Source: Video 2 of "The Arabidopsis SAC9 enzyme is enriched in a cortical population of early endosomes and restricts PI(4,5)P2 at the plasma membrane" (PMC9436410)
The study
The authors study SAC9, a putative phosphoinositide phosphatase of the plant Arabidopsis thaliana. They compare wild-type plants with sac9 loss-of-function mutants, using live imaging of fluorescent lipid sensors and trafficking markers, mostly in the root epidermis of seedlings.

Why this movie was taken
It follows one lipid sensor over time in living root cells of the sac9-3 mutant. The sensor, mCIT-2xPHPLC, is a yellow fluorescent protein (mCITRINE) fused to two lipid-binding PH domains; it reports where the membrane lipid PI(4,5)P2 is. There is a single panel and a single channel, shown in grey, with brighter meaning more sensor. No wild-type control and no drug treatment are shown. Images were taken on a spinning disk confocal microscope, 1 s per frame; the printed clock runs from 00:00 to 00:16 (read as min:s). A scale bar is drawn at the bottom left, but its length is not stated for this movie.

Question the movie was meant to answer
Where in sac9 mutant root cells is the PI(4,5)P2 sensor found, and how does its signal behave over several seconds?

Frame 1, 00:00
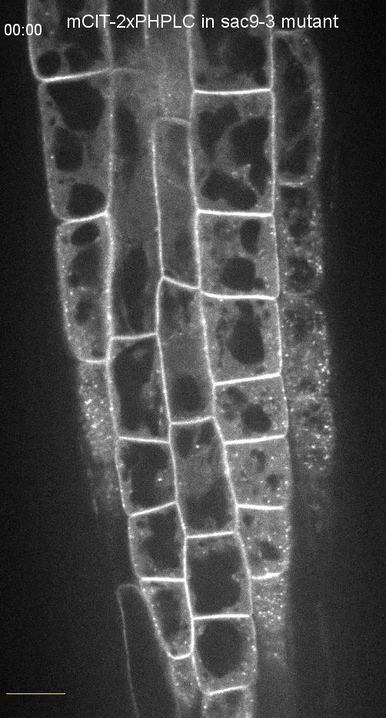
Epidermal cells of the sac9-3 root stand in files. Each has a plasma membrane, cytoplasm and vacuoles, but some files have large vacuoles with a thin rim of cytoplasm, and others have abundant cytoplasm and smaller vacuoles. In plants, PI(4,5)P2 is made largely from PI4P by lipid kinases and removed by phosphatases and lipases. It normally concentrates at the plasma membrane, where it recruits proteins for endocytosis, exocytosis and cytoskeletal control. Vesicles that bud inward must therefore lose it, and SAC9 is a candidate for that clearing step. The movie asks where the lipid sits without SAC9, and whether any internal pool is stationary or mobile.

The plasma membrane still holds most of the concentrated sensor, outlining nearly every cell. Contacts between cells look strongest partly because two membranes lie side by side, but the end walls outshine the side walls, so PI(4,5)P2 may be enriched at the cell poles. Most of the end-wall signal is at the display's maximum, so the size of that difference cannot be read. Unbound sensor probably gives the cytosolic haze, which the dark vacuoles exclude. Many cells also carry discrete puncta, densest in the flanking cells where the optical section grazes the cell cortex and sparser in cells cut through the middle. They are probably vesicles or endosomes just beneath the membrane, although patches within the membrane would look similar in a grazing view. One frame cannot separate these, and without wild type here, their abundance cannot be attributed to the mutation.

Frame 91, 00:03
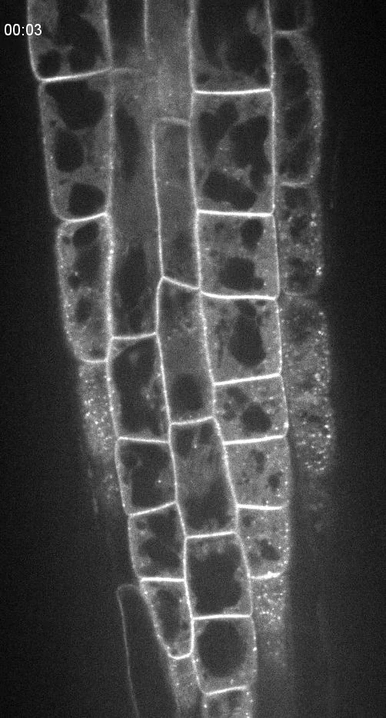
The internal PI(4,5)P2 sensor pool is dynamic, while the plasma membrane pool holds steady. Side walls keep the same shape and nearly the same brightness over three seconds, although a steady signal could still hide rapid exchange of lipid and sensor, and the end walls are too bright on this display to show a small change. In the flanking cells, the speckle pattern of the cortex rearranges from one second to the next, with about half of the puncta having no counterpart at the same place a second later, yet the puncta stay about as dense. Some positions remain occupied, including a bright cluster near the end of one flanking cell. In an inner cell, a bright punctum on a lobe of cytoplasm beside the vacuole also stays almost in place. Mobility therefore varies between compartments.

The turnover weakens the idea that all puncta are fixed membrane patches and favours small vesicles or endosomes, probably moved by diffusion, cytoplasmic streaming or actin–myosin transport. At this sampling I cannot follow most puncta individually, so short-lived patches, or vesicles crossing the focal plane, remain possible. Cytoplasm around the vacuoles also shifts slightly, suggesting that these cells are still actively moving their contents.

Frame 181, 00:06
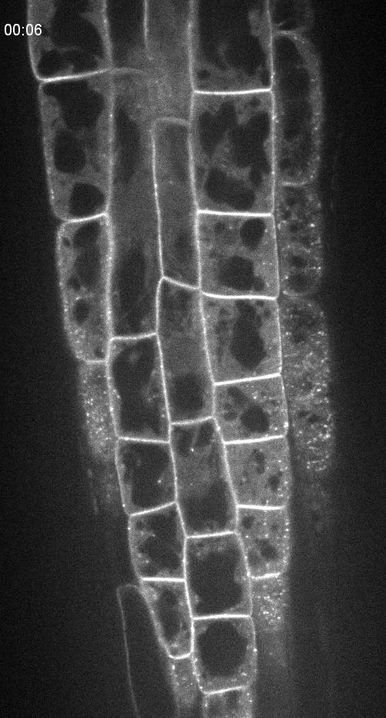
Sensor-positive compartments keep redistributing inside the sac9-3 cells, while the plasma membrane pool of PI(4,5)P2 shows no local change. The bright cluster near the end of one flanking cell loosens by 00:06 to little more than half its earlier signal, but a punctum still sits at its position, so the site is not abandoned. Over the same seconds a bridge of cytoplasm comes into view across that cell's vacuole, dividing its dark profile in two, and puncta lie in the bridge. The bridge reaches the cell edge where the cluster sits. Streaming along it may have drawn puncta away, or the cytoplasm may have shifted into focus.

A few puncta also appear deep inside cells cut through the middle, well away from the cell outline. In an inner cell, one beside the vacuole stays in place. In a central-file cell, another at the foot of a strand between two vacuoles creeps steadily, by about a twelfth of the cell's width in three seconds. Plasma membrane patches cannot easily explain these, so at least some of the sensor probably sits on vesicles or endosomes, some held and some moving with the cytoplasm. Most other puncta still cannot be tracked securely at one-second sampling, and they may leave the focal plane. Nothing here shows one budding from or fusing with the plasma membrane.

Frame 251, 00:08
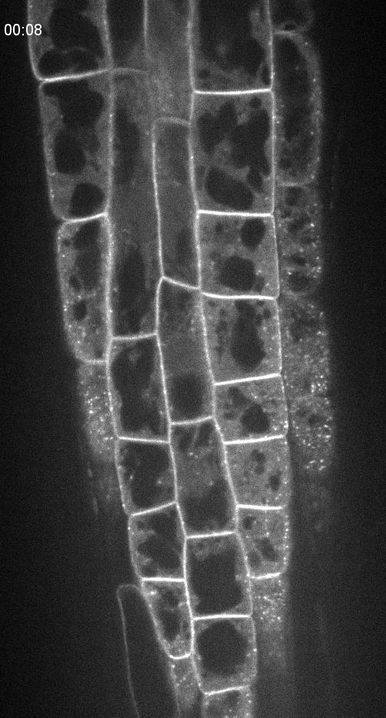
Internal PI(4,5)P2 sensor compartments in these sac9-3 cells behave differently from one another over these two seconds. In a central-file cell, the bright punctum at the foot of a strand between vacuoles keeps creeping in the same direction, away from the strand, and is still present at 00:08, dimmer and with a second, fainter punctum beside it. Such strands usually contain actin bundles, so a vesicle or endosome there is probably being carried slowly with the cytoplasm. The second punctum could be a neighbour arriving or part of the first separating. The movie cannot tell these apart, and the dimming is not evidence that PI(4,5)P2 was removed.

By contrast, the punctum beside the vacuole of a neighbouring inner cell stays in place. A small cluster at a cell corner, against the side wall facing the flanking file, also persists. The corner puncta may be tethered or confined in the cortical cytoplasm, or may be patches of the membrane itself. In the flanking cells, the cortical speckles keep rearranging without obvious depletion, and the cytoplasmic bridge between one cell's vacuoles becomes more distinct. The plasma membrane pool keeps its pattern. The internal pool is therefore probably a mixture of mobile and temporarily held compartments.

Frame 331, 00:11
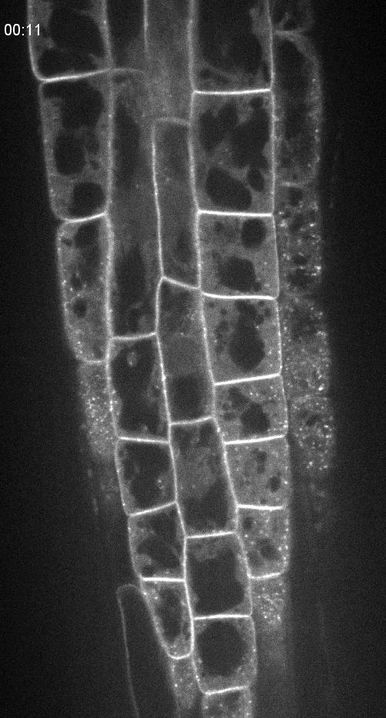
The sac9-3 cells keep remodelling their cytoplasm around the vacuoles, and the internal PI(4,5)P2 sensor compartments rearrange with it. In the central-file cell, the creeping punctum below the strand can no longer be followed. At 00:09 a short row of fainter puncta lies near its last position, and by 00:10 none stands out there, so it was carried off, left the focal plane or lost its sensor. In one inner cell, a faint rounded body inside the vacuole outline, present since the start, sharpens into a small ring by 00:11, with a brighter point on its rim. It is probably a transvacuolar strand or a fold of cytoplasm cut across, and the strand may simply have shifted into focus. The ring should not be read as an enlarged PI(4,5)P2-rich endosome, since cytosolic sensor could outline most of it.

In the flanking cell with the bridged vacuoles, bright puncta gather again at the same edge site where the cluster had loosened, reaching roughly twice the signal seen at 00:06. Puncta therefore return to this place, where the bridge between the vacuoles meets the cell edge and probably channels or retains them. The corner cluster of another cell still persists, supporting a held subset. The plasma membrane pool keeps its pattern, with no visible net loss to the interior.

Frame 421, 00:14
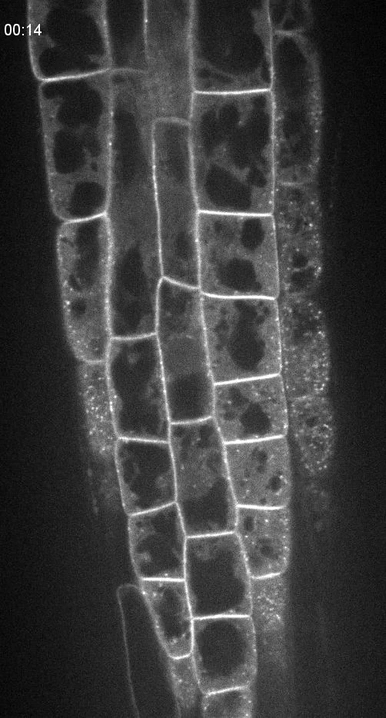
Transvacuolar cytoplasm in these sac9-3 cells keeps moving while the two PI(4,5)P2 sensor pools keep their overall distribution. The small ring inside the inner cell's vacuole loses its bright rim point by 00:12 and softens by 00:14 to a faint rounded body like the one seen earlier. The body itself stays in place, which fits a strand or fold of cytoplasm whose brightest part crossed the focal plane briefly, rather than a compartment forming and dispersing.

In the flanking cell with the bridged vacuoles, the vacuole outlines shift but the puncta remain gathered at the cell edge where the bridge ends. Its occupancy over several seconds suggests that vacuole packing retains puncta there as a group, even if individuals exchange. Puncta also remain against side walls of several inner cells, including the corner noted earlier. The clustered ones may be replacements, but one isolated punctum on a side wall has kept the same spot and brightness throughout, so it is probably a single tethered compartment or membrane patch. The deep punctum beside an inner cell's vacuole, held until now, dims by 00:14 without moving away.

In one central-file cell, an evenly hazy region beside the vacuole is probably the nucleus, containing unbound sensor. It lacks bright puncta, although a few lie along its edge. The plasma membrane keeps its pattern.

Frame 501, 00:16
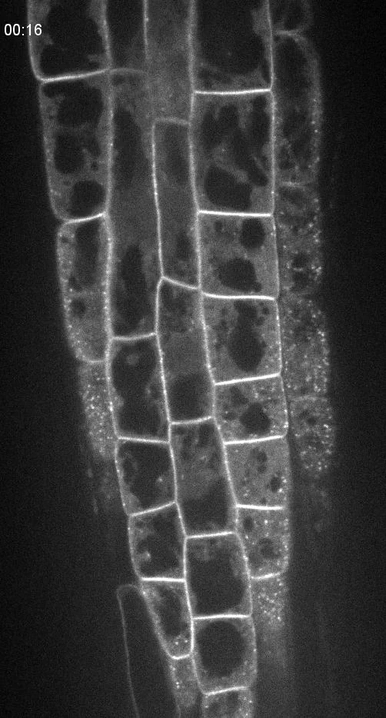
Over the last two seconds, the sac9-3 cells keep the same arrangement: a stable plasma membrane pattern of PI(4,5)P2 sensor and a shifting internal pool. The deep punctum beside an inner cell's vacuole is faint at 00:15 and bright again at 00:16 in the same place. It probably bobbed out of the focal plane and back with its lobe of cytoplasm, though another compartment could have replaced it. Dimming of a punctum therefore need not mean that its PI(4,5)P2 was removed. In another inner cell, the rounded body inside the vacuole stays visible, and a lobe of cytoplasm already bulging into that vacuole at 00:14 keeps its place.

The probable nucleus in the central-file cell stays evenly hazy and free of bright puncta. Puncta continue to rearrange in the flanking cells, while others remain along side walls, supporting a mixed mobile and held population.

Across 16 s, side walls dim by about a tenth, but the cytosol and even the background dim at least as much and the number of puncta does not fall, so photobleaching explains this better than lipid leaving one pool for the other. The mutant therefore maintains internal sensor compartments throughout. Impaired clearance of PI(4,5)P2 from endocytic vesicles could sustain them, and sac9-3 sensor has been reported on endosomes of the endocytic pathway (PMC10355833), but showing either here would require wild-type cells and endosomal markers.

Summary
In plants, PI(4,5)P2 is concentrated at the plasma membrane, and vesicles budding inward are expected to lose it. These sac9-3 root cells carry the sensor in two main places, above a cytosolic haze that is probably unbound sensor. The plasma membrane pool, strongest at end walls, keeps its pattern from 00:00 to 00:16, although molecules could exchange unseen. The internal pool, as puncta, is already present at 00:00 and rearranges within seconds: in the flanking cells about half of the puncta have no counterpart at the same place one second later, yet their number stays level. A minority are held. One punctum on a side wall keeps its spot throughout, and one beside a vacuole stays in place, dims at 00:14–00:15 and is bright again there at 00:16. A cluster at the edge of one flanking cell loosens by 00:06 as a cytoplasmic bridge appears across the vacuole, then gathers again at the same site by 00:10–00:11. A punctum below a strand in a central-file cell creeps for about 8 s and is lost from view at 00:09–00:10. Vacuole outlines and strands shift throughout, so streaming probably carries some puncta. The ring-like body in one vacuole, sharpest at 00:11 but present throughout, is probably a cytoplasmic fold. The whole image dims modestly, as photobleaching would cause. No budding or fusion is resolved.

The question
The movie answers this partly. The PI(4,5)P2 sensor is found at the plasma membrane, diffusely in the cytosol and in many intracellular puncta. The frame at 00:00 already shows all three, and puncta deep in the cytoplasm, followed from 00:00 to 00:08, argue that not all are membrane patches. Comparing 00:00, 00:06, 00:08, 00:11, 00:14 and 00:16 shows stable cell outlines while most puncta rearrange and some stay held. One-second sampling in one plane lets only a few isolated puncta be followed and does not give general speeds or lifetimes. Without wild type or endosomal markers, the movie cannot show that losing SAC9 causes the puncta, or which compartment they are. Other work places the sensor in sac9-3 on endosomes of the endocytic pathway (PMC10355833).

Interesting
1. End walls outshine side walls at every time shown. PI(4,5)P2 may be enriched at cell poles, affecting polar trafficking. The difference is clear, but most end-wall signal is at the display's maximum, so its size is unknown, and wall tilt also changes brightness. Compare with a neutral membrane marker in unsaturated images, in wild type too.

2. Neighbouring files differ: one has abundant hazy cytoplasm, small vacuoles and cells roughly a third shorter than those of the central file at the same level. This matches hair-cell (trichoblast) files, which are known to have shorter cells and smaller vacuoles than non-hair files (PMC4384535), though developmental stage and section depth could contribute. It might affect how far puncta travel. I am fairly sure of the difference, less of its cause. Combine a cell-identity reporter with puncta counts at matched depth.

3. Some sites keep their puncta: side walls and corners of inner cells, and the edge site in a flanking cell where a cytoplasmic bridge meets the cortex and a loosened cluster gathers again. Endosomes could be retained near sites of uptake or trapped by vacuole packing, or wall puncta could be membrane domains. The persistence is clear; its cause is not. Use faster volumetric or TIRF imaging with clathrin and TGN/early endosome markers, with and without actin disruption.

